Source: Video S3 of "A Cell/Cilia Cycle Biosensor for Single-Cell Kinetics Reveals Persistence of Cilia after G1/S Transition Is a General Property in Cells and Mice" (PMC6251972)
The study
The authors built a single construct, Arl13bCerulean-Fucci2a, that labels cilia and cell cycle stage together, put it in cultured cells and mice, and used it for live imaging.

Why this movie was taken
To follow primary cilia of living mouse NIH 3T3 fibroblasts during serum starvation, which promotes cilium growth. The analysis focused on G1 cells. As far as can be told, no drug was added; a companion movie uses an actin (ARP2/3) inhibitor, CK-666, and a mix-up with it cannot be fully excluded. ARL13B-Cerulean (cyan) marks the cilium. Nuclei carry mCherry-hCdt1 (G1) or mVenus-hGem (S/G2/M); magenta is probably mCherry and yellow probably mVenus, but the colour key is not stated. One panel, spinning-disk confocal. The printed clock runs from 00:20 to 03:00 hr over 17 frames, so about 10 min apart if evenly spaced; time zero is not defined. Scale bar 20 µm.

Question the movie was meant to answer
What happens to the length, shape and integrity of individual primary cilia over time after serum is removed?

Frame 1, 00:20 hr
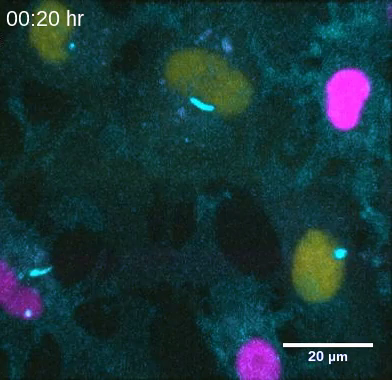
These are NIH 3T3 fibroblasts, each able to build one primary cilium: a microtubule axoneme grown from the mother centriole and sheathed in a membrane carrying signalling receptors. The small GTPase ARL13B associates with that membrane, so ARL13B-Cerulean outlines the cilium, with a weaker pool across the cell body. Because the centriole is also needed at the mitotic spindle, ciliation is tied to the cell cycle. In other work, serum withdrawal favours exit into G0 and cilium growth, while serum return triggers disassembly. Length reflects a balance between tubulin delivery and removal, plus possible membrane loss from the tip. The movie asks how individual cilia behave during starvation.

The population is not yet uniform. Assuming the probable colour key, three nuclei carry mVenus-hGem (S/G2/M) and several carry mCherry-hCdt1 (G1). Two cilia are already elongated, about 5 to 6 µm: one beside the large upper hGem nucleus, the other near two touching hCdt1 nuclei at the left edge. Compact signals beside the other two hGem nuclei could be short cilia or cilia seen end-on. So cilia are apparently compatible with S/G2 here. The brightest hCdt1 nucleus has no evident cilium in this view. The dark ovals could be nuclei without detectable reporter or gaps between spread cells; one frame cannot tell.

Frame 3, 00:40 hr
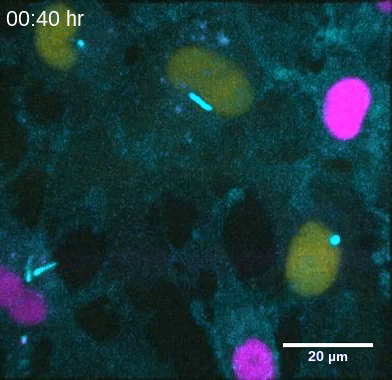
The established cilia hold their length while changing shape and angle, as expected of flexible axonemes moved by the cell around them. The cilium beside the large upper hGem nucleus straightens and tilts but stays near 5.5 µm, so any net growth over 20 minutes is below what this view can resolve. The compact ARL13B signal of the lower hGem cell rounds up, probably by turning toward end-on, though slight shortening is possible. It and the upper-left spot travel with their nuclei, the latter beside a deepening nuclear notch, supporting cilia anchored at perinuclear centrosomes.

At the left edge, a second cilium is probably swinging into view. A dim ARL13B-positive spot at 00:20 becomes a strand of about 5 µm by 00:40, faster than an axoneme is likely to grow. It makes an open V with the elongated cilium, and their near ends stay about 2 µm apart with a clear dip in signal between them. That favours two cilia on neighbouring basal bodies over one branched cilium. A pale multichannel spot drifts about 6 µm away from the hCdt1 nuclei, more like a vesicle than a cilium. No nucleus switches reporter.

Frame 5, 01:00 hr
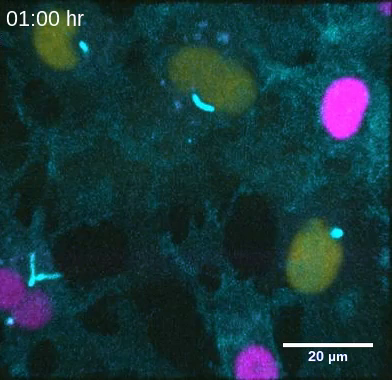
The cilia are pivoting and bending on their anchors, with little sign of changing size. The cilium beside the large hGem nucleus bows into an arc but stays close to 6 µm along its curve, so a compliant axoneme is probably being pushed by cytoplasm or the neighbouring nucleus. Beside the notched upper-left hGem nucleus, the compact ARL13B spot opens steadily into a rod of about 2.5 to 3 µm, so it is a cilium rather than a vesicle. It may be tilting into the focal plane or growing, and its full length is not yet known.

At the left edge, the two ARL13B strands spread to nearly a right angle. The upright one brightens and lengthens in view from about 5 to 7.5 µm in 20 minutes, as a cilium rotating into the focal plane would; the other is about 6 to 7 µm. Their bases now touch or overlap, but the gap at 00:40 makes adjacent basal bodies likelier than a branch. Two touching hCdt1 nuclei lie beside them, so this may be a binucleate cell with extra centrioles, or two close cells. The pale spot reverses toward the nuclei, consistent with a mobile vesicle. No cell switches reporter.

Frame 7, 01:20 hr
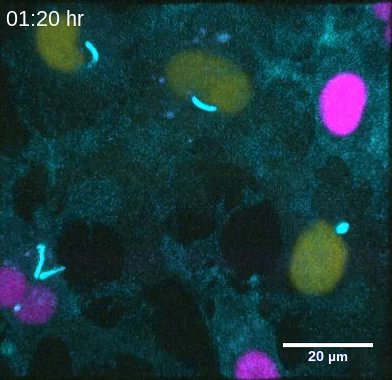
The cilium beside the notched upper-left hGem nucleus is swinging into the focal plane. It stays a rod of about 2.5 to 3 µm until 01:10, then appears as an arc of about 6 µm by 01:20. Tubulin delivery is unlikely to build 3 µm of axoneme in ten minutes, so this was probably a long cilium seen steeply tilted. The compact signal in the lower hGem cell could hide similar length.

At the left edge, the two ARL13B strands close to a narrower V, with bases side by side and barely resolved. The upright one develops a thickened, slightly hooked tip, which the authors' arrow marked at 01:10. Membrane or cargo may be accumulating there, although a bent tip seen obliquely could look similar. In other work, including on NIH 3T3 cells, tips that bud off carry ARL13B but lack acetylated tubulin, so they are mainly membrane (PMC6219037). Nothing has detached here. The cilium beside the large hGem nucleus keeps its length, and no nucleus switches reporter.

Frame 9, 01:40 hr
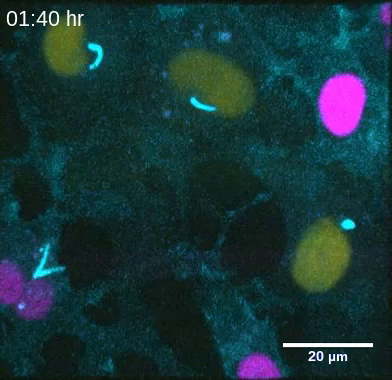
The upright cilium at the left edge may be starting to release material from its tip. Its hooked, thickened end persists at 01:30, and by 01:40 a small ARL13B-positive spot lies just beside a thinner tip, with a faint gap between them. That fits a membrane bud pinching off, a process that in other work involves actin at the ciliary tip. A folded tip with its bend out of focus, or a passing vesicle, could look the same, so the spot needs to move away before I would call it shedding. The shaft remains about 7 µm long, so any loss is small.

The bases of the two strands overlap again. They were clearly apart at 00:40, so this fits two mobile, neighbouring bases seen in projection, though a branch is not formally excluded.

The cilium beside the notched hGem nucleus shows only a 3.5 µm rod at 01:30, with a fainter tail continuing its curve, then a hook of about 7 µm at 01:40. That supports tilting over regrowth. The other cilia keep their size, and no nucleus switches reporter.

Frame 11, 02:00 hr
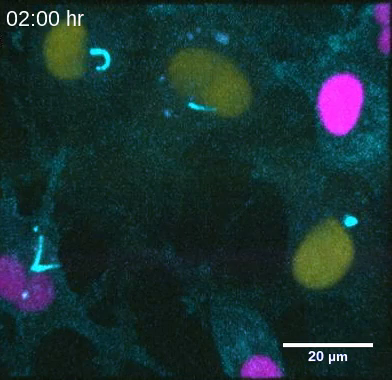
The upright cilium at the left edge now appears to release a small piece of its tip. At 01:50 a fainter bridge of ARL13B still joins the spot to the hooked tip; by 02:00 the spot sits about 2 µm beyond the tip with a clear gap. The faint gap at 01:40 was therefore probably a fold. The shaft stays near 7 µm, so the loss looks like a membrane bud with little, if any, axoneme. In other work, actin helps sever such buds (PMC11724091). A tether too thin to see, or a passing vesicle, is not excluded.

The cilium beside the large hGem nucleus starts to fade and taper from one end, losing nearly half its ARL13B signal between 01:40 and 02:00. Granules in the same cell stay sharp, so it is probably tilting out of the focal plane; ARL13B loss or resorption from that end is possible.

The upper-left hGem cell's cilium curls into a tighter hook of about 7 to 8 µm as the nuclear notch flattens. Between the cells, dark gaps enlarge and ARL13B-positive strands between them thin, probably from cell retraction, although thin cytoplasm leaving focus would look similar. No nucleus switches reporter.

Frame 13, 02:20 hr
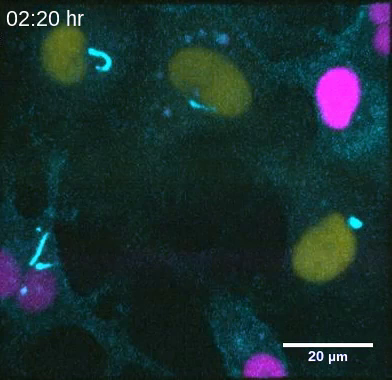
The cilium beside the large hGem nucleus is now only partly visible. At 02:10 it keeps about a quarter of its 01:40 ARL13B signal, over some 3 µm; by 02:20 it recovers to about 40%, with a thin tail. Recovery favours tilting in and out of focus over permanent resorption, though its true length is unknown.

The two cilia at the left edge again show separate bases, nearly 2 µm apart centre to centre, as at 00:40, which favours two basal bodies over a branch. A narrow gap also opens between the touching hCdt1 nuclei. The bases were apart earlier while the nuclei touched, so the two separations need not be linked. The lower cilium's bright part shortens from nearly 6 to about 4 µm, but a faint tail continues beyond it, so tilting is likelier than resorption.

The released-looking ARL13B spot stays about 2 µm from the upright cilium's tip, off its axis as the shaft tilts. A freely diffusing vesicle should have left, so it is probably held by the cell surface or an unseen tether. The shaft keeps its 7 µm or so.

The upper-left cilium unbends slightly without clear loss. The dark area between the cells keeps growing. No nucleus switches reporter.

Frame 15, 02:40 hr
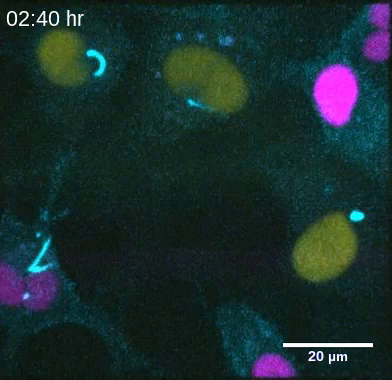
The released-looking ARL13B spot is probably held on or near the cell surface. It shifts about 1.3 µm along with the upright cilium's base, while the gap at the tip widens from about 2 to 2.6 µm. That makes a freely floating vesicle unlikely and a short, rigid link to the tip less likely, though a thin flexible tether remains possible. The cilium itself stays about 7 to 8 µm long, so whatever was lost has not led to visible axoneme resorption.

The two neighbouring bases meet again by 02:30, while the hCdt1 nuclei keep a narrow gap, so the bases do not simply follow the nuclei. The lower cilium recovers to about 5 µm, supporting tilting over resorption.

The cilium beside the large hGem nucleus stays faint, at about 40% of its 01:40 signal, with one end tapering away beside the nucleus while granules nearby remain sharp. That points to the cilium's own tilt or loss of ARL13B, more than to drifting focus. The nucleus itself shows two overlapping lobes, either one folded nucleus or two.

As the upper-left hGem cell's cilium opens into a smoother arc, its nucleus re-forms a notch facing it, consistent with fluctuating forces around the centrosome. No nucleus switches reporter.

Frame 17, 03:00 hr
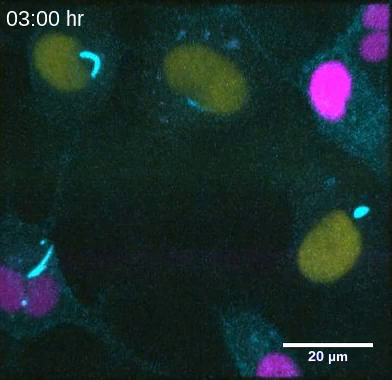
The neighbouring cilium at the left edge swings up against the upright one. Their angle narrows at 02:50, and by 03:00 they read as a single shaft, thick in its lower half and thin toward the tip. With their bases seen apart earlier, this is best explained by two cilia lying side by side. The thick part is only about 4 µm long, so the neighbour is also tilted or, less likely, shorter.

The ARL13B spot shifts almost 2 µm in roughly the same direction as the tip, staying about 2 µm from it. It therefore still moves with the cell, so final release is unproven. The upright shaft remains about 8 µm long, so an hour after the apparent budding there is no sign of shortening.

The cilium beside the large hGem nucleus, faint since 01:50, nearly disappears. Nearby granules blur only now, so focus explains this last drop better than the earlier fading, whose cause stays open. The compact cilium of the lower hGem cell reaches about 4 µm across, from about 3 µm at 00:40. That is slow enough for growth as well as tilting. No nucleus switches reporter. Overall, these cilia mainly pivot and bend, with one apparent tip loss.

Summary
A fibroblast's primary cilium is a microtubule axoneme anchored at the mother centriole and sheathed in ARL13B-bearing membrane. Its length depends on tubulin turnover and membrane loss, and its posture on forces from the cell around it. Over 00:20 to 03:00 the visible cilia mostly pivoted and bent. The cilium beside the large hGem nucleus held about 5.5 to 6 µm until 01:40, then faded from one end from 01:50, partly recovered at 02:20, and nearly vanished by 03:00. The upper-left hGem cell's cilium appeared as a spot at 00:20, a short rod at 01:00 and a 7 µm hook by 01:40. It changed too fast and too reversibly for growth alone, so tilting is likelier. Beside two touching hCdt1 nuclei, two ARL13B strands, with bases about 2 µm apart at 00:40 and again at 02:10 to 02:20, opened to nearly a right angle (01:00) and lay together by 03:00. They are probably two cilia. One thickened at its tip from about 01:10, and by 02:00 a small spot sat beyond it. The spot stayed within 2 to 3 µm, so complete release is unproven. No tracked nucleus switched reporter.

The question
Partly answered. Shape changes are clear: cilia bend, tilt and curl (upper-left cell, 00:20 to 03:00). No cilium shows proven growth or resorption, but tilt in this single view prevents measuring slow change. The lower hGem cell's compact cilium rises from about 3 to 4 µm, which could be growth or tilt, and the fading cilium beside the large hGem nucleus could be tilting or losing ARL13B. For integrity, one cilium in a probable G1 cell apparently lost a small piece of tip: a thickened tip at 01:10 to 01:20, an adjoining spot at 01:40, a faint bridge at 01:50, and a clear gap from 02:00. The shaft remained 7 to 8 µm, arguing against major axoneme loss. One event, without a membrane or axoneme marker, cannot give a frequency or exclude a tether. Without a serum-fed comparison, the movie cannot attribute the event to starvation.

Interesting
The two neighbouring cilia lie beside a touching pair of hCdt1 nuclei, and another pair appears at the upper right. They could be recent sister cells, since hCdt1 accumulates through G1, or binucleate cells. Confidence in two cilia is moderate to high, in their cell of origin low; tracking from mitosis with membrane and centriole markers would decide.

The apparent tip fragment moves with its cell. It may be tethered, or captured by the cell surface, limiting where its contents go. In the companion movie's untreated panels, ARL13B-positive spots also linger near cilia for hours. Confidence is moderate that it is retained, low on how. Faster volumetric imaging, a second membrane dye and correlative electron microscopy would test this.

From 01:50 the dark area between cells grows while diffuse cell-body ARL13B signal falls in some cells but holds around the upper-left hGem nucleus. Uniform bleaching does not explain that pattern. Cells may be retracting and thinning, or thin cytoplasm may be leaving focus. Confidence in the change is high, in its cause low. A cytosolic reference marker and z-stacks would separate these.

